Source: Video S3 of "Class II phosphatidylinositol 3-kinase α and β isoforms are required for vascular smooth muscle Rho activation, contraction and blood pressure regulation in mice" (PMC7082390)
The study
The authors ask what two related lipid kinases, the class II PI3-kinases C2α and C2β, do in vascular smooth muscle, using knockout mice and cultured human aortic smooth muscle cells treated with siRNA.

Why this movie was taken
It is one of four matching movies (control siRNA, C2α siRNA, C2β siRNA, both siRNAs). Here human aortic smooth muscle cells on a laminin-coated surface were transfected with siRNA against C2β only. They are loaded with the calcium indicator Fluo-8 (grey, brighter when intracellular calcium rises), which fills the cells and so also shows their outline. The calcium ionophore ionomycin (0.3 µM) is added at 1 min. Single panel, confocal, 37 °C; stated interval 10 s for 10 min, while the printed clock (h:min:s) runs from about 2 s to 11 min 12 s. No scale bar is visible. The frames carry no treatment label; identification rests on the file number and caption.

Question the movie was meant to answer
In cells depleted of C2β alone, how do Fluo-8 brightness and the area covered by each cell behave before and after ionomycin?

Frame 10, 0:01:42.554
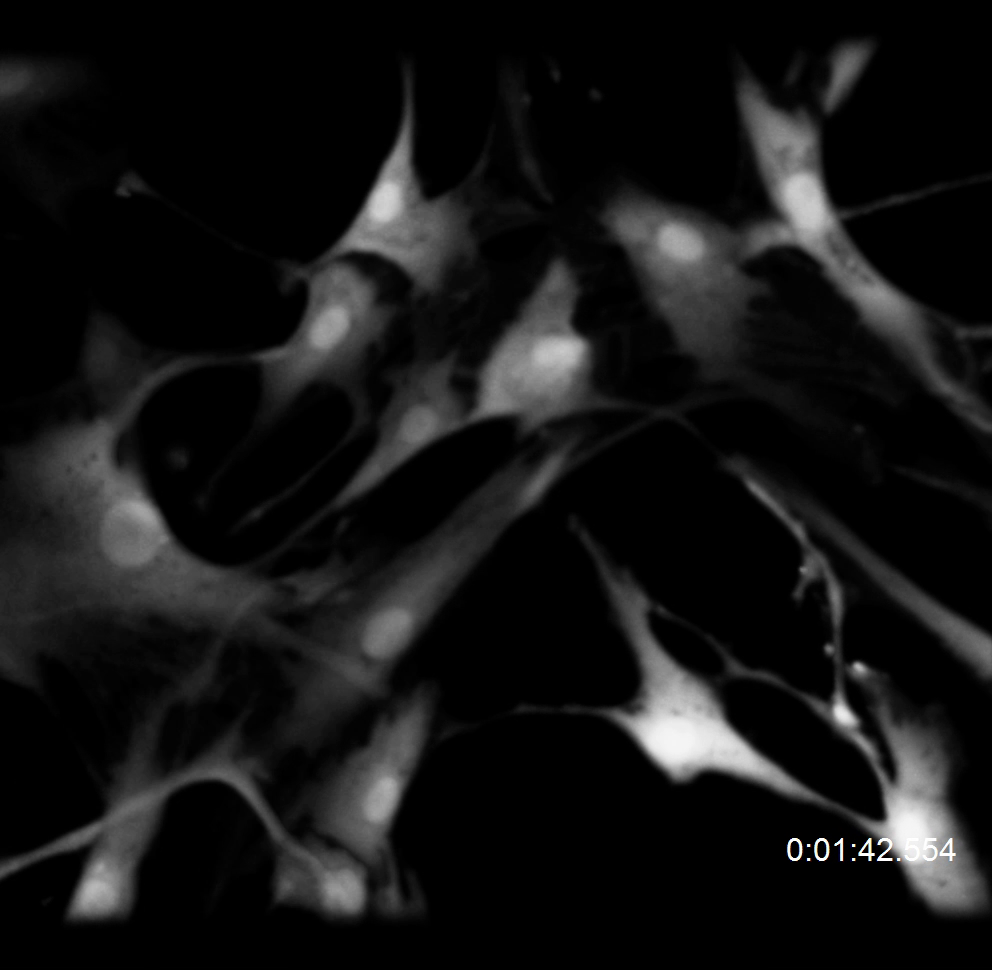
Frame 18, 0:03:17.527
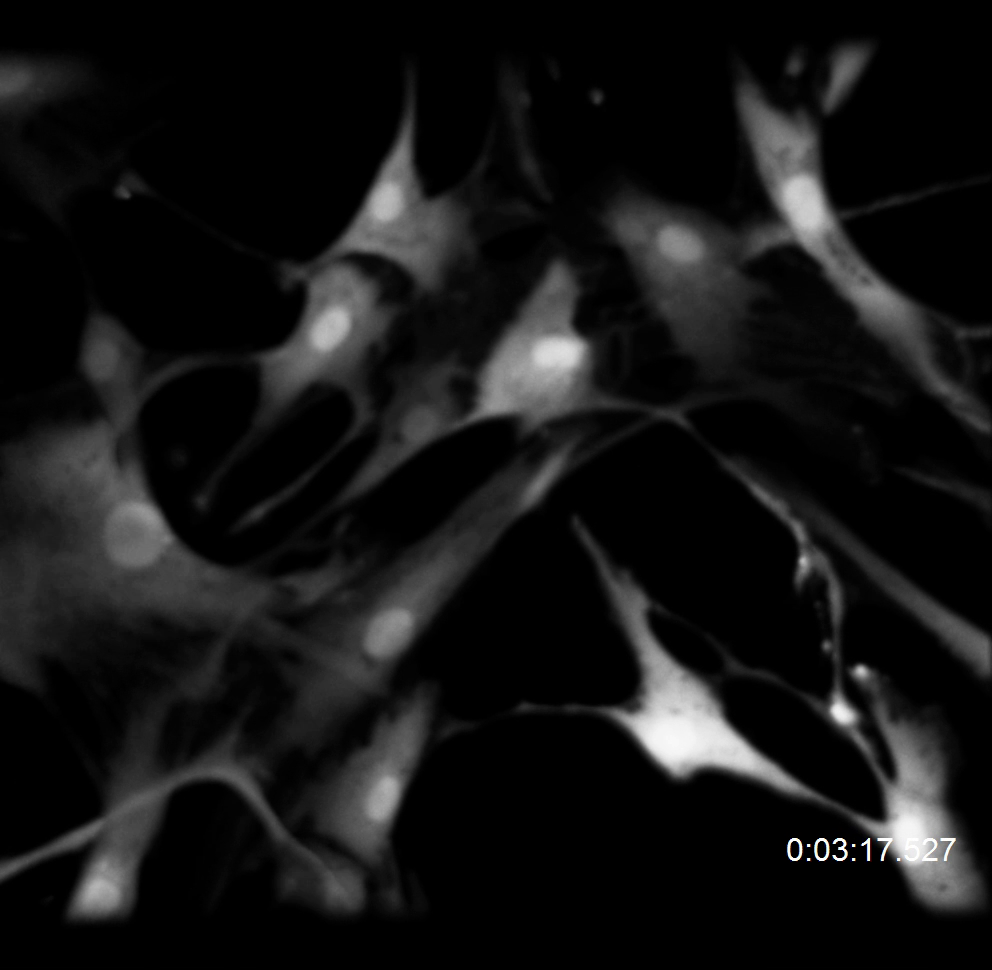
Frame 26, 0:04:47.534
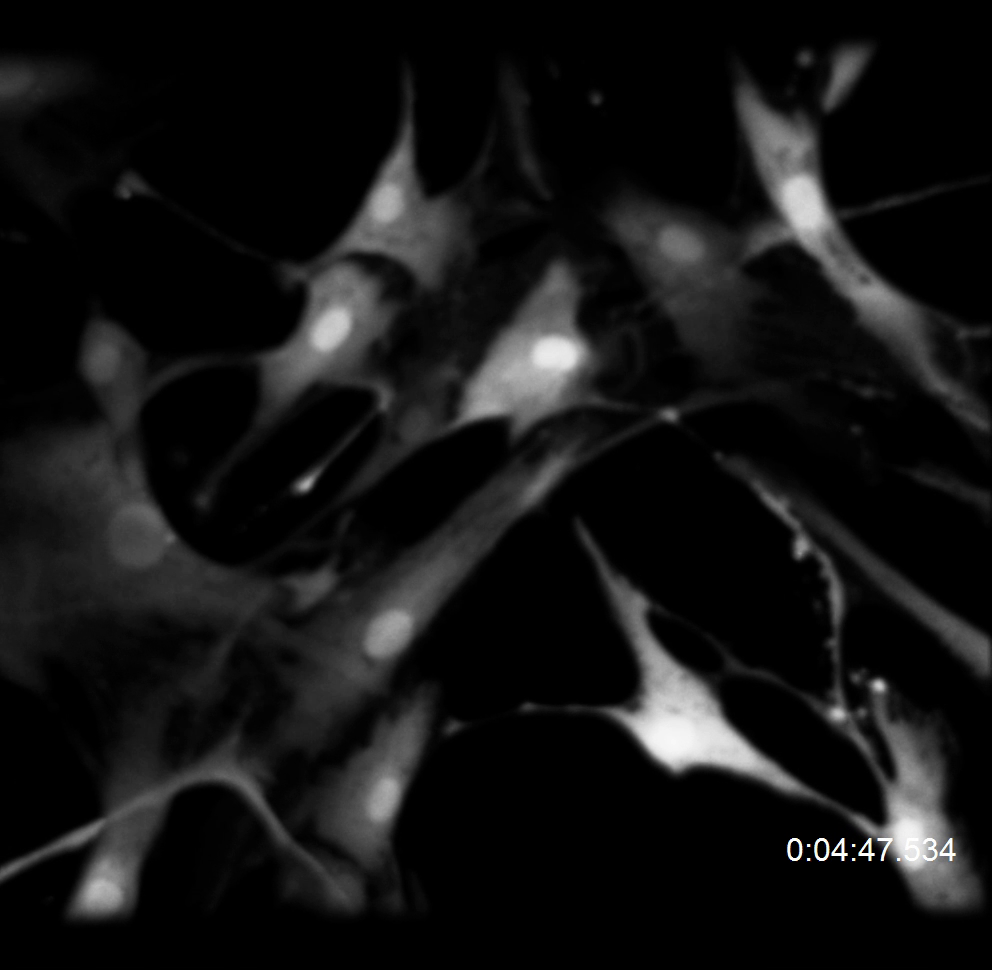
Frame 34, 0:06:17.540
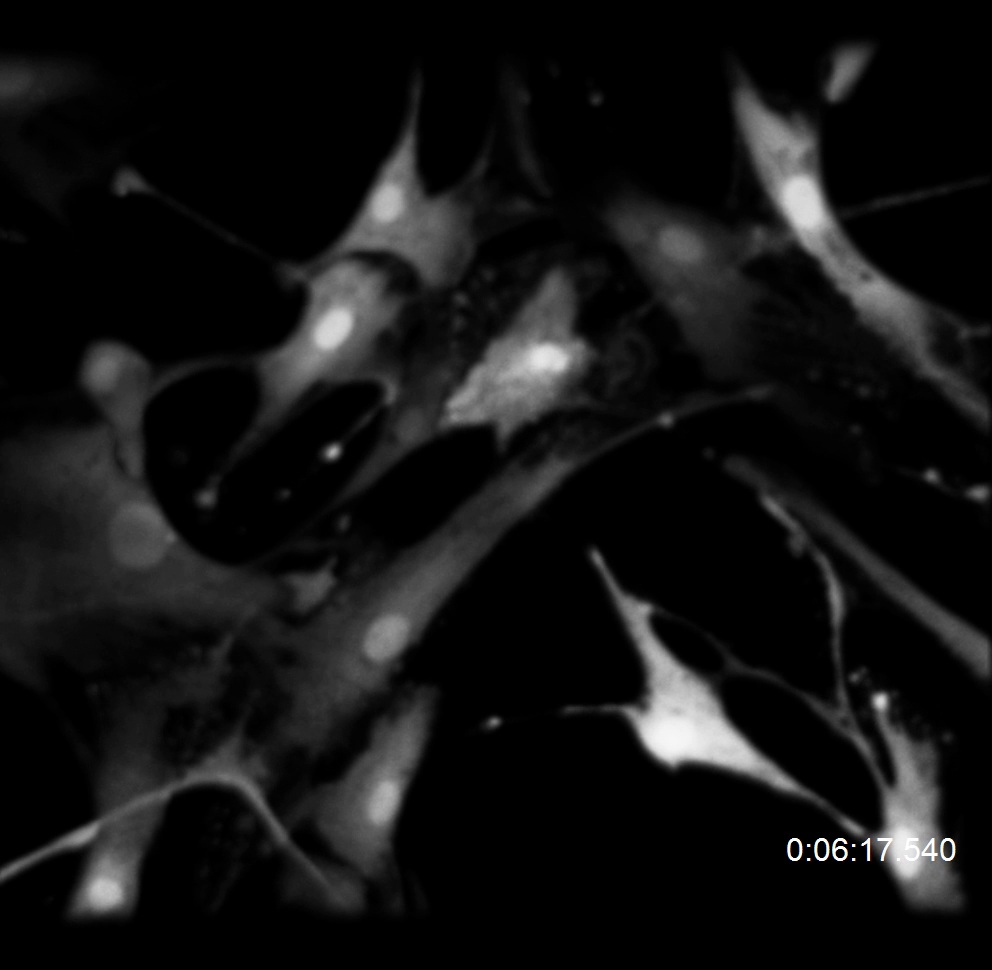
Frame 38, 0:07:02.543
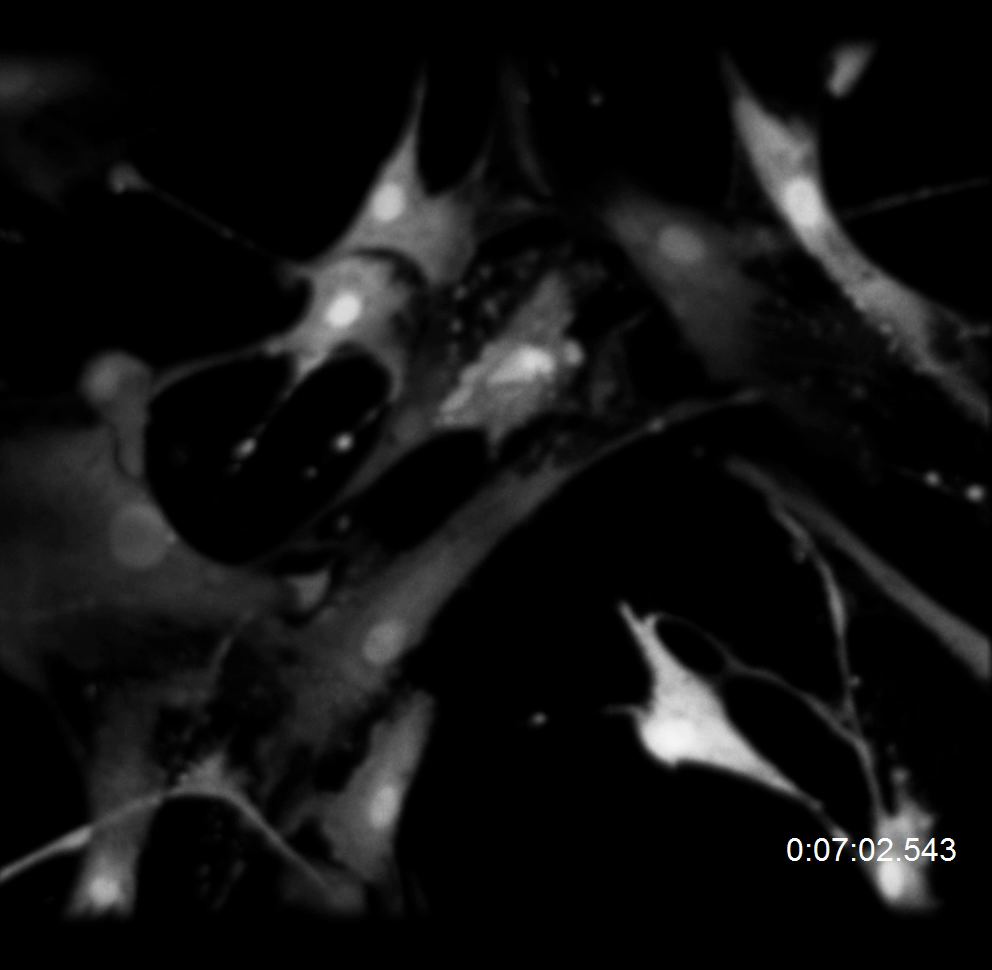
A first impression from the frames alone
A cell with prolonged high calcium signal never shortens, while its touching neighbour does. Seen: the pointed cell's nucleus and body brighten with Fluo-8 by 1:32-1:42 and are still among the brightest in the field at 11:12, yet its long upper arm and outline barely change. The upper left cell touching it also brightens, then gathers in its lower body from about 6:37. The broad cell also keeps its area, but its signal sags early. Neither size nor duration of the Fluo-8 signal therefore predicts shortening. Inference: a step after calcium (phosphatase restraint through Rho-ROCK, contractile protein content, adhesion strength) differs between neighbours. This is the step said to be affected by C2 kinase loss, so mosaic knockdown is one candidate; phenotype differences are another.

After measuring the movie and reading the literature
Calcium-lit muscle cell stays long beside contracting neighbour
After a calcium-raising drug, one smooth muscle cell kept a raised calcium-dye signal for ten minutes with almost no change of outline while the cell touching it collapsed, but the collapsing cell had the larger and steadier signal, and in two of four movies a longer-lasting signal did go with more shortening.

What cannot be tested comes first. No movie carries calibrated calcium, force, adhesion, phospho-myosin or per-cell knockdown, so any step after calcium is inference. The one available test, whether calcium course predicts area loss cell by cell, came out against the reader's wording in two of four movies.

The pointed cell is much as described. Its nucleus reaches 2.5 times baseline, dips to 1.9, rises again to 2.2 and ends at 1.6; its cytosol follows. Its body keeps its area, losing between 0 and 14% depending on threshold. Its arm is less still than stated: it swings 25 pixels sideways and its visible tip recedes about 20 while dimming at the image margin.

The comparison is weak. The touching neighbour stays at 3.2-3.9 times baseline until it lets go at frames 36-37, with about twice the summed signal. The pair therefore fits 'more calcium, more shortening' equally well. The neighbour's collapse is a sudden detachment of thin processes, so failing adhesion is part of what is measured.

Across cells, the size of the first calcium peak does not favour shortening; the pooled relation is weakly inverse (rho -0.30, n 59). Duration differs. Signal persistence goes with area loss under control siRNA (rho 0.65, n 15) and C2α siRNA (0.62, n 14), not significantly in this movie (0.43, n 13), and unreliably in the double knockdown. Restricting to cells wholly in view removes significance everywhere, so the relation is suggestive only. In the three usable movies 16 of 24 high-plateau segments shortened and 5 stayed long; of 18 low-plateau segments 5 shortened and 10 stayed. With a stricter cut the stayers are 3 of 16. Exceptions like the pointed cell exist but are few. Two are control-siRNA cells, so mosaic knockdown is not needed.

The paper plots wide scatter in area loss and separate calcium traces but never pairs them. Its C2β calcium panel has no trace above about 1.8 after four minutes, unlike these two cells by my regions. It attributes contraction loss without calcium loss to Rho-ROCK and myosin phosphatase, at group level, and its Rho imaging has no C2β-alone condition.

The best reading is ordinary variability. A lasting calcium rise may help and does not suffice; what decides the rest is unseen. The nearest opened papers are the source and PMC8419454, which also leave calcium and area unpaired. What is left as new is a small pairing of the two, from one movie per condition.

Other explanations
1. Calcium amount or duration explains this pair (about 40% for the pair, not exclusive of the above). For: neighbour 3.2-3.9 against 1.9-2.2; persistence relation in S1 and S2. Against: in the main movie 4 of 6 low-plateau segments shorten, and early peak size is if anything inversely related: pooled rho -0.30, p 0.02 over four movies, n 59; -0.32, p 0.04 over three; S1 fixed threshold -0.61, p 0.016.
2. Mosaic siRNA knockdown (about 5%). Against: in Fig. 6b C2β loss alone does not reduce contraction; 2 of 11 high-plateau control-siRNA segments behave alike. For: blots show 20-25% protein left; per-cell level untested.
3. Dye or geometry artefact as sufficient account of the prolonged signal (about 20%). For: single-wavelength dye, black clipping, no background; F0 differs widely between cells. Against: outline stable while nucleus and cytosol dip and rise together; field mean is falling meanwhile.
4. Pointed cell is anchored, pulls isometrically, or shortens out of view (about 30%, a component of the main reading). For: arm enters the margin and swings 25 px. No force measured.
5. Neighbour detaches from ionomycin toxicity rather than contracting (about 25%). For: beads, blebs, sudden snap, later dye loss. Against: area loss under control siRNA is reduced by Y-27632 in Fig. 6b, at group level only.

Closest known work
Nearest opened: PMC7082390 (source): same assay and cells; calcium and area both plotted per cell but unpaired; contraction and calcium separated at group level. Next opened (keyword passages): PMC8419454: calcium traces of individual human smooth muscle cells and area change after U46619, averaged per field, unpaired. PMC8830533 opened by keyword, no matching passage. Not opened, abstract openings only: PMC7979631, PMC6408479 (single-cell force), PMC4819215, PMC8304034 (reviews of MLCK and Rho-kinase calcium sensitisation). Left as new: only the pairing of calcium course with area loss in the same cells, from four movies; the principle that calcium and force separate through myosin phosphatase is established knowledge.

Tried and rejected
All-segment correlation gave S1 plateau rho 0.79 but included process fragments; with segments >=9000 px it was 0.50 and 0.48 (fr 20-30 window). End brightness against area loss (rho -0.72) is partly circular. S4 relative-threshold area has 'onset' at frames 11-13 in many cells, dim processes dropping below threshold, and its two area measures disagree in sign, so S4 is not trusted either way; it is excluded from the 24 and 18 counts. S1 segment 3 was listed as a stayer in a check (-0.04) but is 0.34 by the fixed threshold, so it was dropped. S2 segment 5 is only just above the cut (1.41). Pooled plateau: three movies rho 0.40 p 0.009, all four 0.25 p 0.05. Controlling for F0 leaves plateau rho at 0.17, 0.49, 0.67, 0.10 in main, S1, S2, S4, so baseline brightness does not create the S1 and S2 relation. Absolute dF is weaker (0.30, 0.41, 0.31, 0.16). Cells within a movie are not independent; one movie per condition. The frame 7 dip (14.0->12.0) is taken as an addition or focus disturbance. Bright cells (F0>150) excluded. Segmentation automatic, not hand-corrected. Drift of the broad cell under 5 px.

